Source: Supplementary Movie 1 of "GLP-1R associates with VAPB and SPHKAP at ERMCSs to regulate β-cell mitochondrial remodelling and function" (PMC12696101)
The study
The authors ask which proteins the GLP-1 receptor (GLP-1R), a hormone receptor targeted by type 2 diabetes drugs, works with in insulin-secreting pancreatic β-cells after an agonist activates it, and where in the cell this happens. One candidate partner is VAPB, a membrane protein of the endoplasmic reticulum (ER).

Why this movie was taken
To follow receptor and VAPB together in living cells during stimulation with the agonist exendin-4 (100 nM in the imaging methods). The cells are rat INS-1 832/3 insulinoma cells stably expressing SNAP/FLAG-tagged human GLP-1R and transfected with EGFP-VAPB; not every cell need carry the green marker. Red: GLP-1R, labelled with a SNAP-Surface dye before stimulation; the paper describes the probe as membrane-impermeable, so it marks receptor exposed at the cell surface at labelling. Green: EGFP-VAPB, marking VAPB-containing ER. Single merged confocal view, one image every 6 s, 49 frames (about 5 min), played at 5 frames per second. No clock or scale bar is visible in the frames supplied; the exact moment of exendin-4 addition relative to the first frame is not stated.

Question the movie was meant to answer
How are the labelled receptor and VAPB distributed in the cells over time with exendin-4, and does their spatial relationship change?

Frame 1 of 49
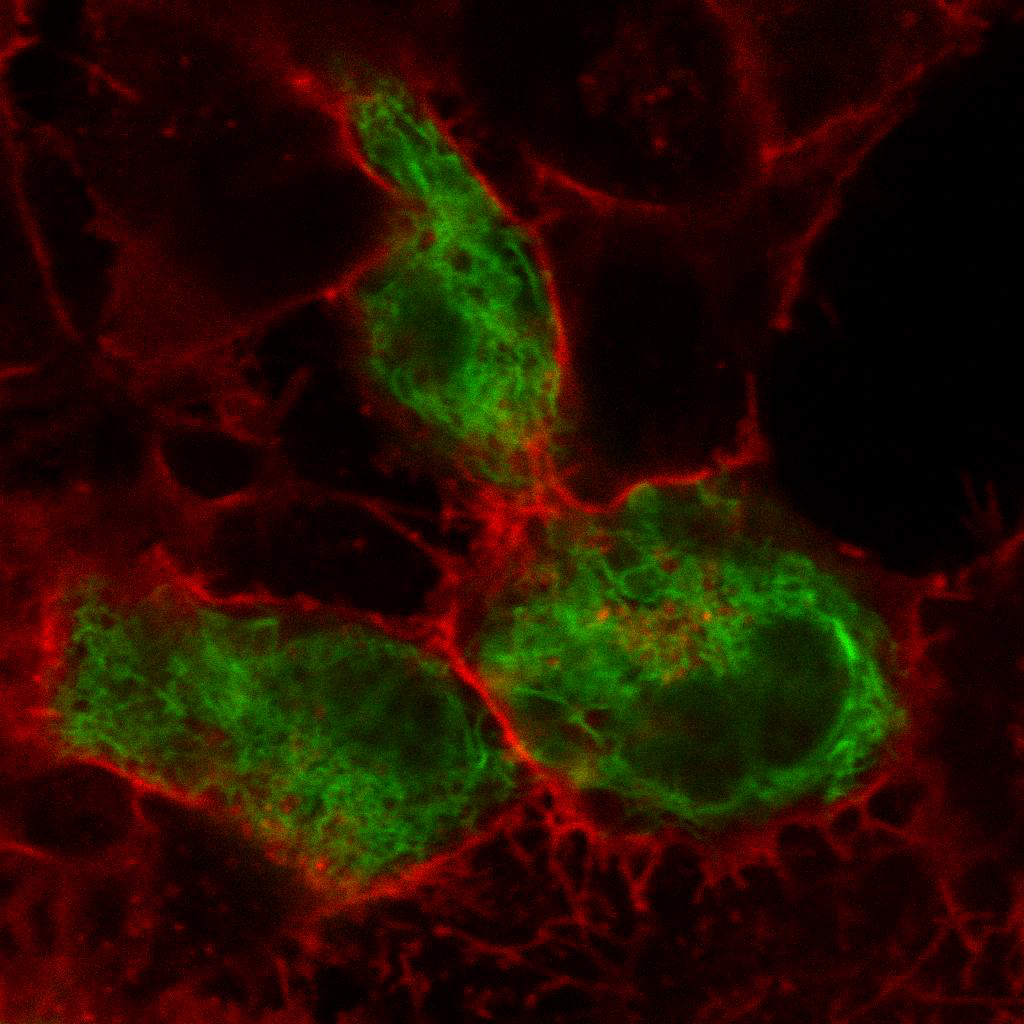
These β-cell-derived cells carry GLP-1R on their plasma membrane, where an agonist such as exendin-4 activates Gs, raises cAMP and so boosts glucose-stimulated insulin release. In β-cells the activated receptor is known to internalise quickly and keep signalling from endosomes. VAPB is anchored in the ER membrane with its binding domain facing the cytosol; in other work it tethers the ER to endosomes, plasma membrane and other organelles by gripping partner proteins. The experiment asks whether receptor carried inward by exendin-4 comes to lie against this VAPB-bearing ER.

At this moment most labelled receptor is still at the surface, tracing cell borders, junctions and fine, branching protrusions. Three cells express EGFP-VAPB, which fills the cytoplasm as a reticular network, wraps the nuclei and leaves their interiors dim; their neighbours show receptor alone.

Some receptor is already inside. In the lower right VAPB cell, puncta cluster beside the nucleus within the ER meshwork. Because the dye cannot cross membranes, these are probably endosomes holding receptor internalised since labelling, either through basal turnover or early agonist action, as the timing of addition is unknown. ER threads surround them closely, but crowded cytoplasm alone could produce that proximity, so it does not yet show tethering.

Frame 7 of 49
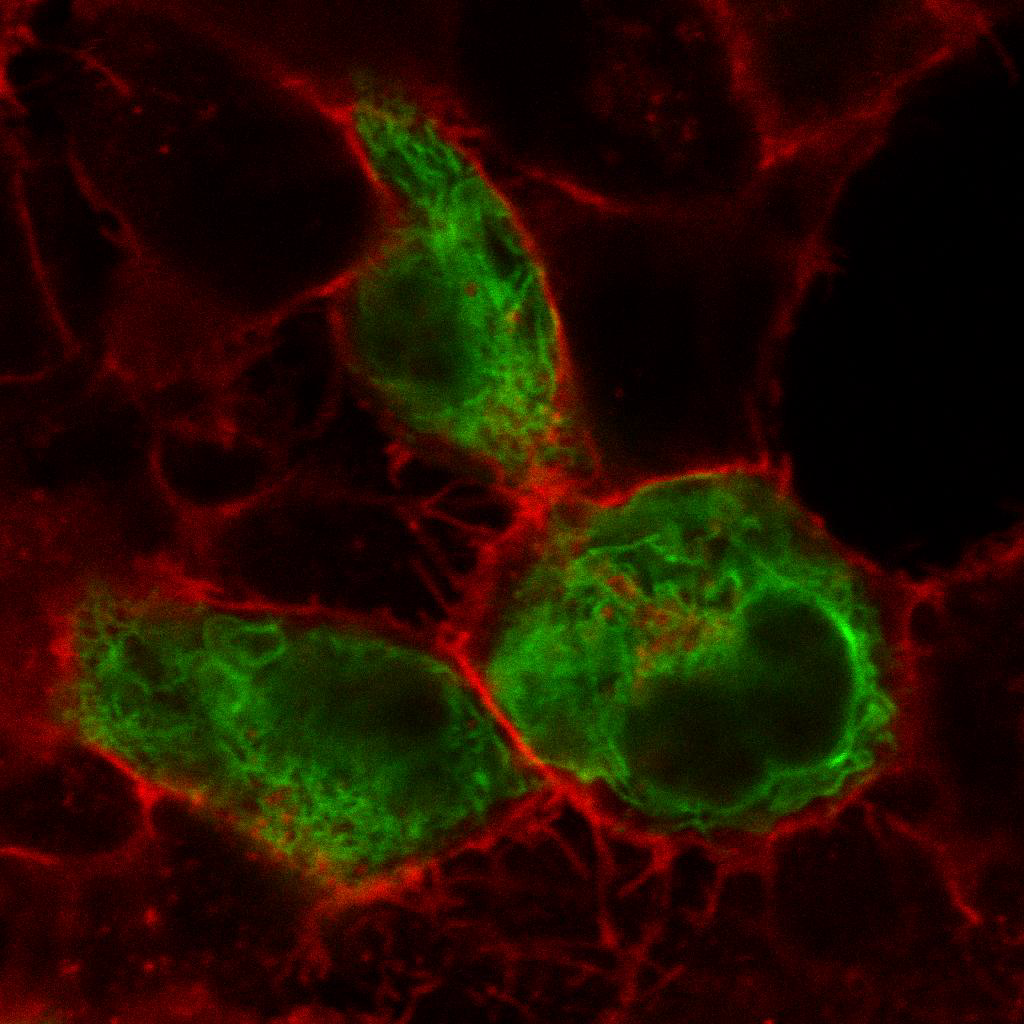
The endosome-like GLP-1R compartment in the lower right cell stays put while the ER around it keeps reshaping. Over these 36 s its puncta shift and regroup but remain in the pocket indented into the nucleus. This is probably the juxtanuclear recycling or Golgi area, where microtubule motors gather endosomes. VAPB-bearing tubules rearrange between them, leaving dark gaps and curved strands within seconds, as the ER normally does in living cells. Receptor and ER therefore stay close neighbours, but no individual punctum can be followed bound to one tubule.

A few receptor puncta also show within the ER of the upper and left VAPB cells. Surface receptor still outlines every cell, so there is no clear wave of internalisation yet.

The lower right cell looks rounder, its nuclear lobes have sharpened, and the fine protrusions beneath it look sparser; a focal shift could explain much of this, so the new puncta are weak evidence of agonist-driven uptake.

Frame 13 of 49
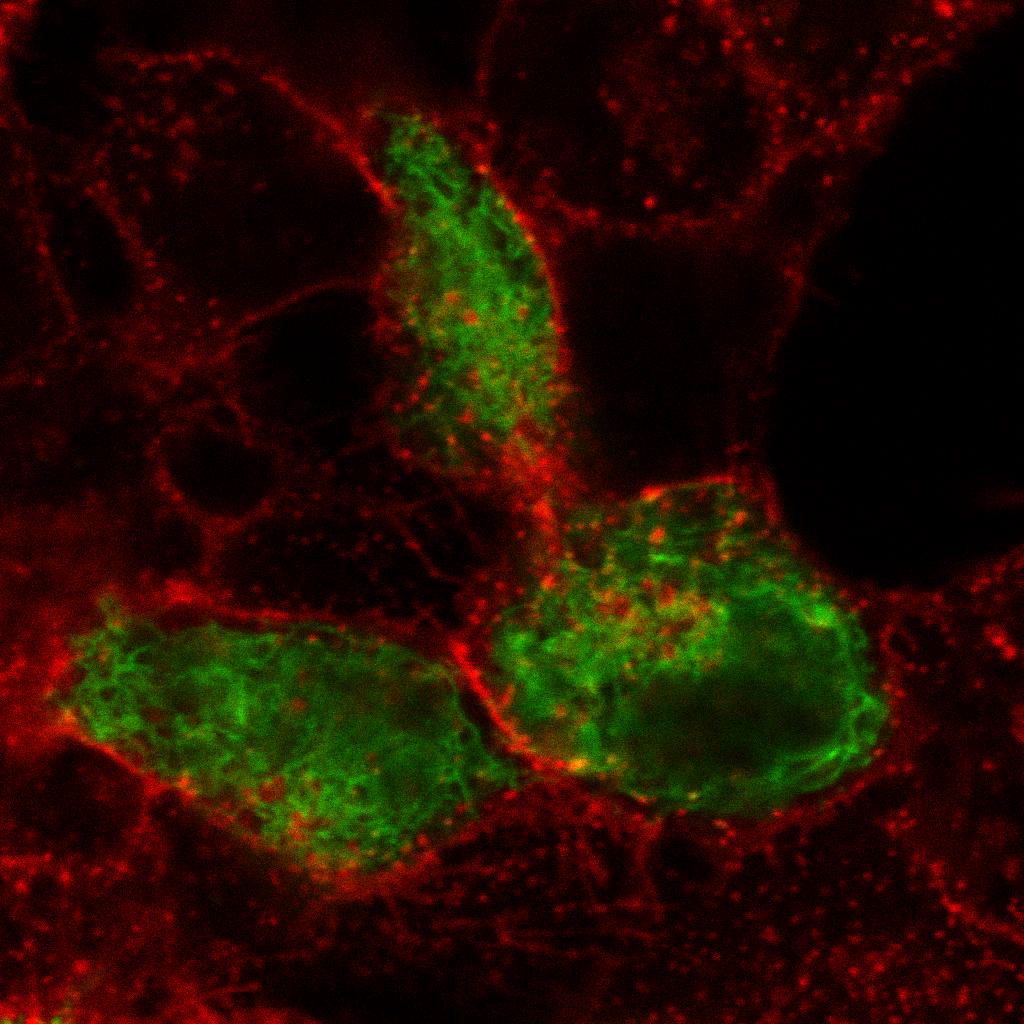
A wave of receptor clustering and uptake has now begun, most likely because exendin-4 has reached the cells. Over the first 12 to 18 s little changes; then GLP-1R puncta multiply within a few frames, in cells with and without EGFP-VAPB, so the VAPB construct is not needed to trigger it. Surface outlines turn from smooth to beaded, as expected if activated receptors gather into clusters and clathrin-coated pits, known routes for this receptor. Some peripheral spots are therefore probably still on the membrane, while those deeper in the cytoplasm are likely endosomes. The upper cell's nucleus leaves view, so a focal shift adds some spots, but it poorly explains beading in so many cells.

In the lower right cell, new puncta appear mainly near the edge, whereas the juxtanuclear cluster preceded the wave, favouring basal turnover for that older pool. Several edge puncta now overlap VAPB signal, possibly at ER contacts, though this resolution cannot establish tethering.

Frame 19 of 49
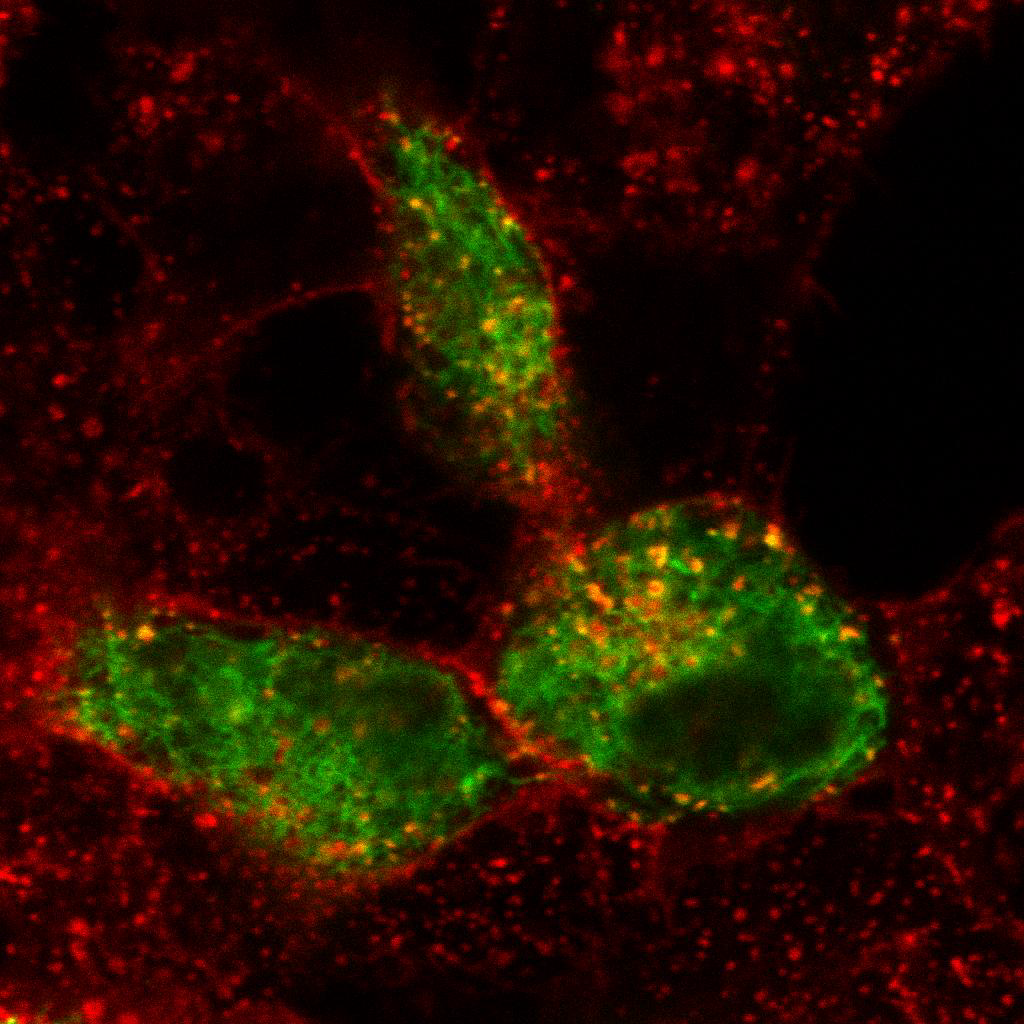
Activated GLP-1R is leaving the surface and gathering in endosomes, and VAPB now appears to concentrate around many of them. Over these 36 s the smooth receptor outlines of several cells fade while puncta become larger and brighter, including in cells without EGFP-VAPB. Uptake is uneven, since the junction between the left and lower right VAPB cells keeps much of its receptor.

The ER response follows closely. Within 12 to 18 s, spots strong in both receptor and VAPB appear near the edge of the lower right cell, then deeper and in the upper cell; the left cell shows fewer. Some look ring-like, as if VAPB-bearing ER were wrapping an endosome. Receptor puncta in neighbours lacking EGFP-VAPB show no such VAPB-channel signal, arguing against dye bleed-through. The older juxtanuclear cluster overlaps less strongly, so newly internalised receptor may be favoured.

This goes beyond crowding and suggests ER–endosome contacts, probably through VAPB gripping an endosomal partner, although direct binding to GLP-1R remains unproven.

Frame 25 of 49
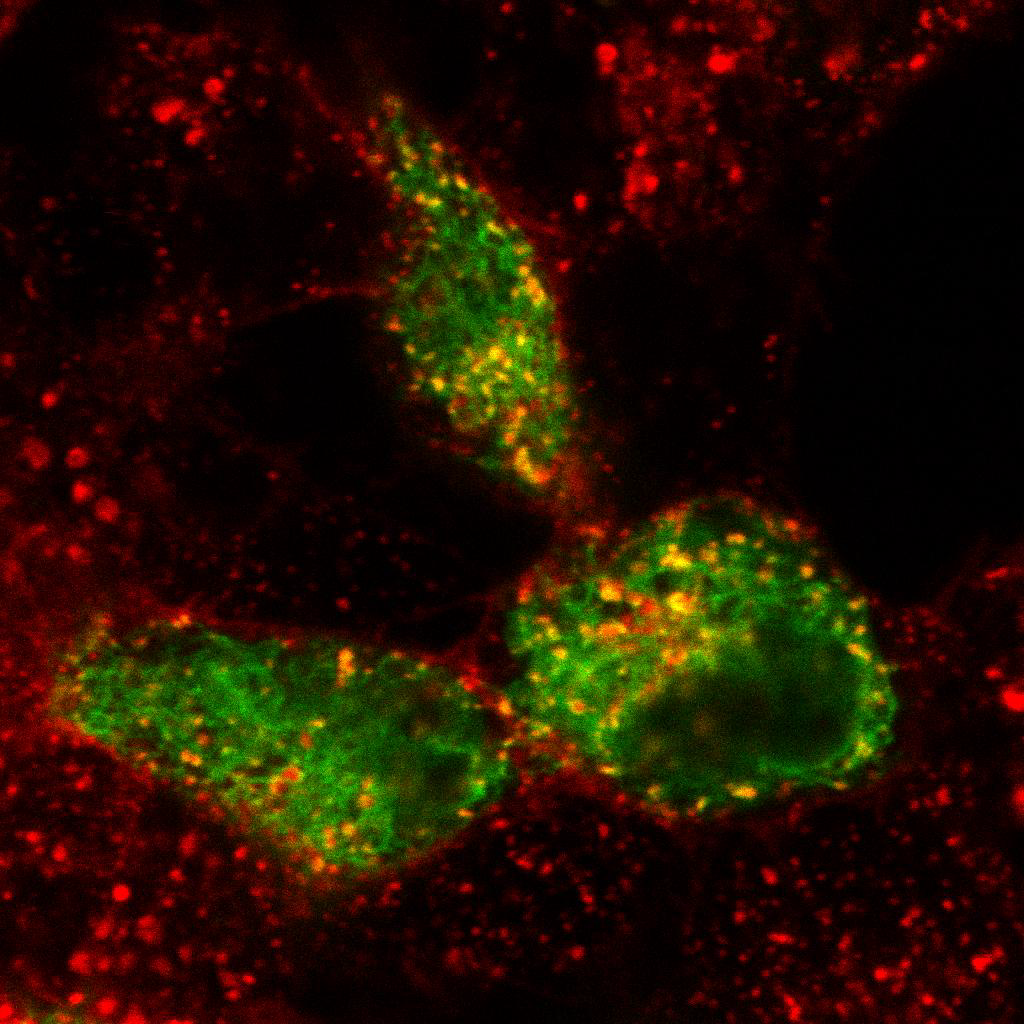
Endocytosis keeps draining GLP-1R from the surface, and the internalised receptor is being consolidated into larger endosomes while VAPB gathers at more of them. The junction between the left and lower right cells, which had held on to its receptor, breaks into puncta, and remaining outlines and protrusions dim further. In several neighbours without EGFP-VAPB, small puncta give way to fewer, larger, rounder bodies, probably through early endosome fusion, though no single merger can be followed and a focal shift may add to the change.

The left VAPB cell, slow at first, now carries many puncta strong in both proteins, and most in the upper cell are double-positive. This delayed spread between cells fits VAPB recruitment tracking receptor uptake. Because VAPB is anchored in the ER, it probably concentrates by diffusing along the membrane and being trapped at contacts. The surrounding network persists, so only part of the pool redistributes. The juxtanuclear cluster remains receptor-dominated in places, so VAPB enrichment is still selective.

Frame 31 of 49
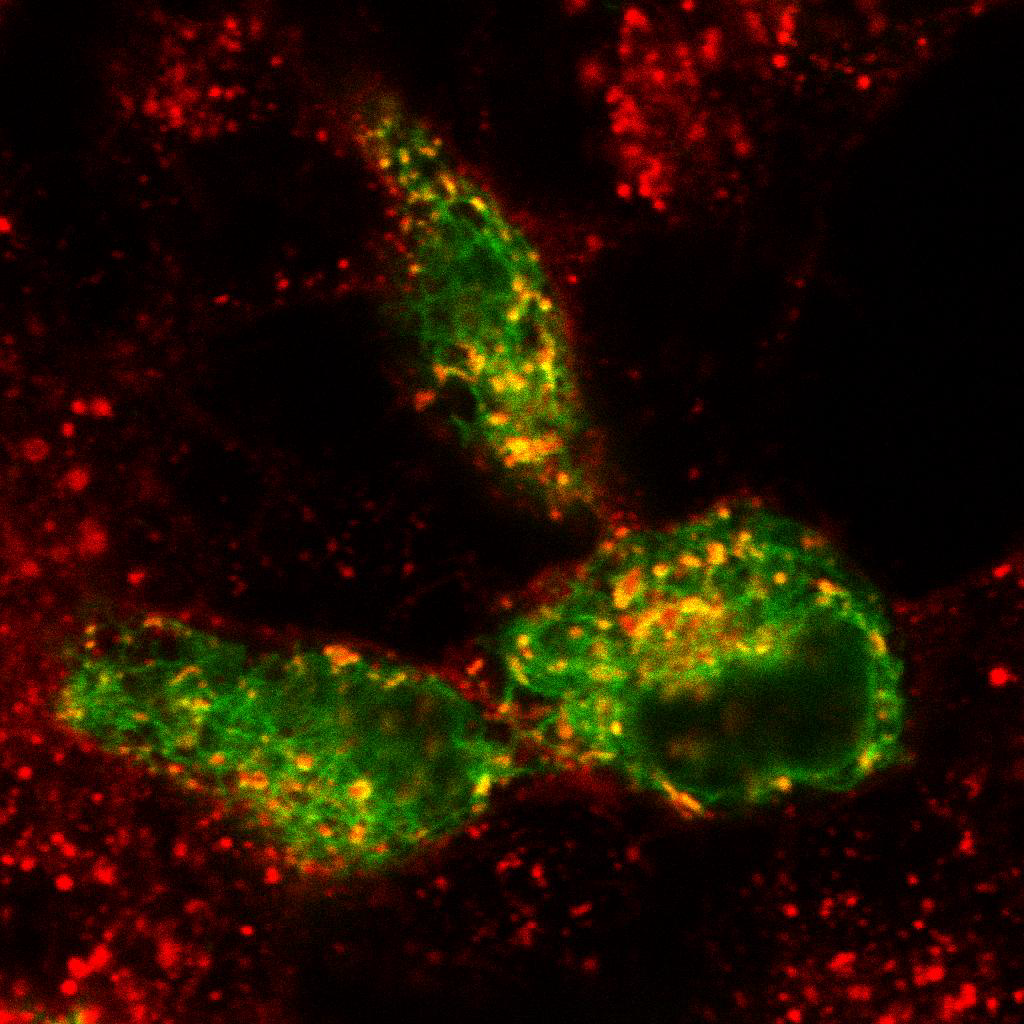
Receptor-laden endosomes now seem to be moving inward and clustering, and VAPB enrichment goes with them. In the lower right cell, the juxtanuclear region gains many puncta strong in both proteins, so the earlier contrast with a receptor-dominated older pool is weakening, although overlap there still lags behind that at the edge. Either newly internalised receptor is arriving there, probably by dynein transport along microtubules, or the older endosomes are acquiring ER contacts; overlapping puncta prevent telling these apart. Neighbours without EGFP-VAPB also show denser receptor clusters, notably two above the VAPB cells, which suggests the sorting does not depend on the construct.

Double-positive structures persist as a population more than a minute after they first appeared, which favours sustained contacts over passing collisions, although individual contacts may still turn over. Some at the cell margins are elongated, perhaps ER running along an endosome or near the plasma membrane. Between them the upper cell's VAPB network looks more open and threadlike, and a dark gap has opened at its margin. VAPB in ER away from receptor dims only slightly in this cell and not in the other two, so ER reshaping or a focal shift explains this better than VAPB draining into contacts.

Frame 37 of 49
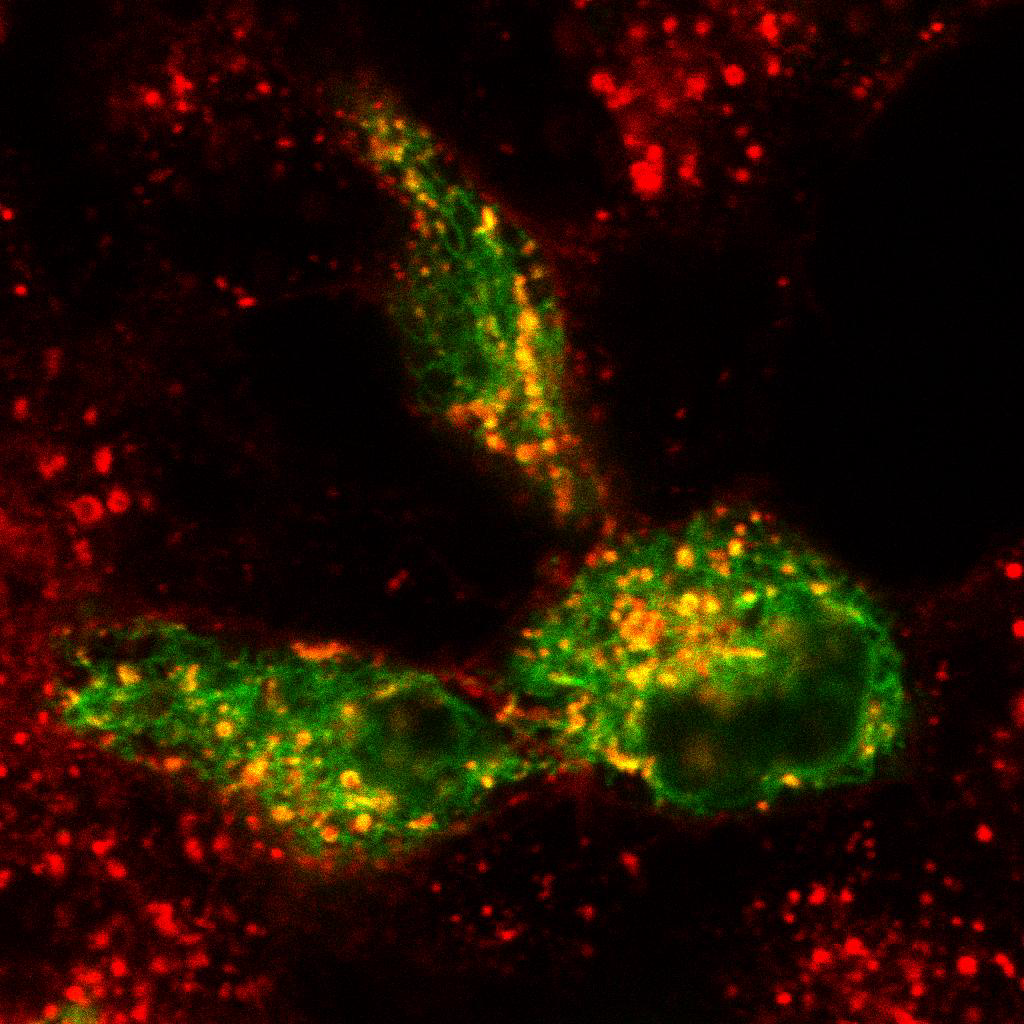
The system has moved from bulk uptake to endosome consolidation, with VAPB-rich ER staying closely associated. In neighbours without EGFP-VAPB, receptor bodies become fewer and slightly larger, and the ring forms that a few at the left already showed are clearer. Receptor there probably sits mainly in the endosome's limiting membrane, where its signalling tail would still face the cytosol and the ER.

In the left VAPB cell, double-positive puncta also become more distinct, while the lower right cell's juxtanuclear haze resolves into separate bodies; a focal shift may sharpen both. Some bodies there and at the upper cell's lower end remain receptor-dominated, so VAPB enrichment still varies between endosomes. The fraction of receptor puncta enriched in VAPB is holding at about two thirds, as it has since roughly two minutes, so recruitment seems to have reached a steady level.

In the upper cell, double-positive puncta rearrange within seconds and now line up along one side, perhaps on a microtubule or ER strand, or simply because the nucleus leaves them little room. Sustained association therefore does not immobilise them: endosomes and ER probably move together, or contacts break and re-form.

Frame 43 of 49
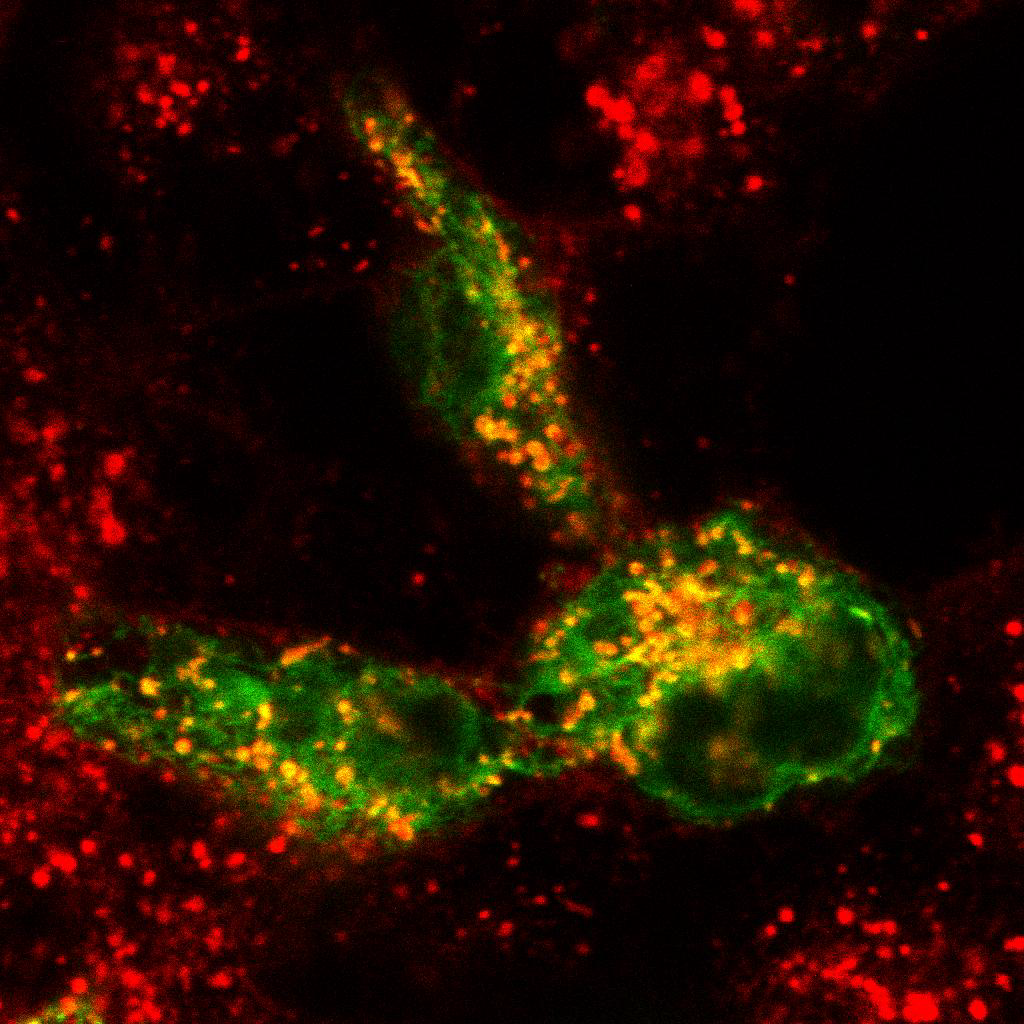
GLP-1R endosomes are gathering further in the perinuclear cytoplasm, and VAPB-rich ER remains with them. In the lower right cell, double-positive bodies pack more densely into the pocket beside the nucleus, while much of its far rim carries few, consistent with inward, probably dynein-driven, transport. In the upper cell the nucleus is visible again and the puncta crowd the cytoplasm beside it.

In the left cell, double-positive rods continue to appear among the rounder bodies, and one structure is briefly branched before rearranging over the next frames. These could be endosomal tubules alongside ER, or neighbouring puncta overlapping; in other cells, losing VAP causes PI4P to build up on endosomes and disturbs the retromer and WASH machinery that sorts cargo there (PMC6546808). A receptor-dominated patch at the cell's upper margin persists but changes shape, while a nearby patch of bright VAPB carries little receptor. Association therefore still varies locally, and VAPB can also look concentrated where ER is merely dense. Receptor bodies also cluster in neighbours without EGFP-VAPB, again suggesting that this trafficking does not require the construct.

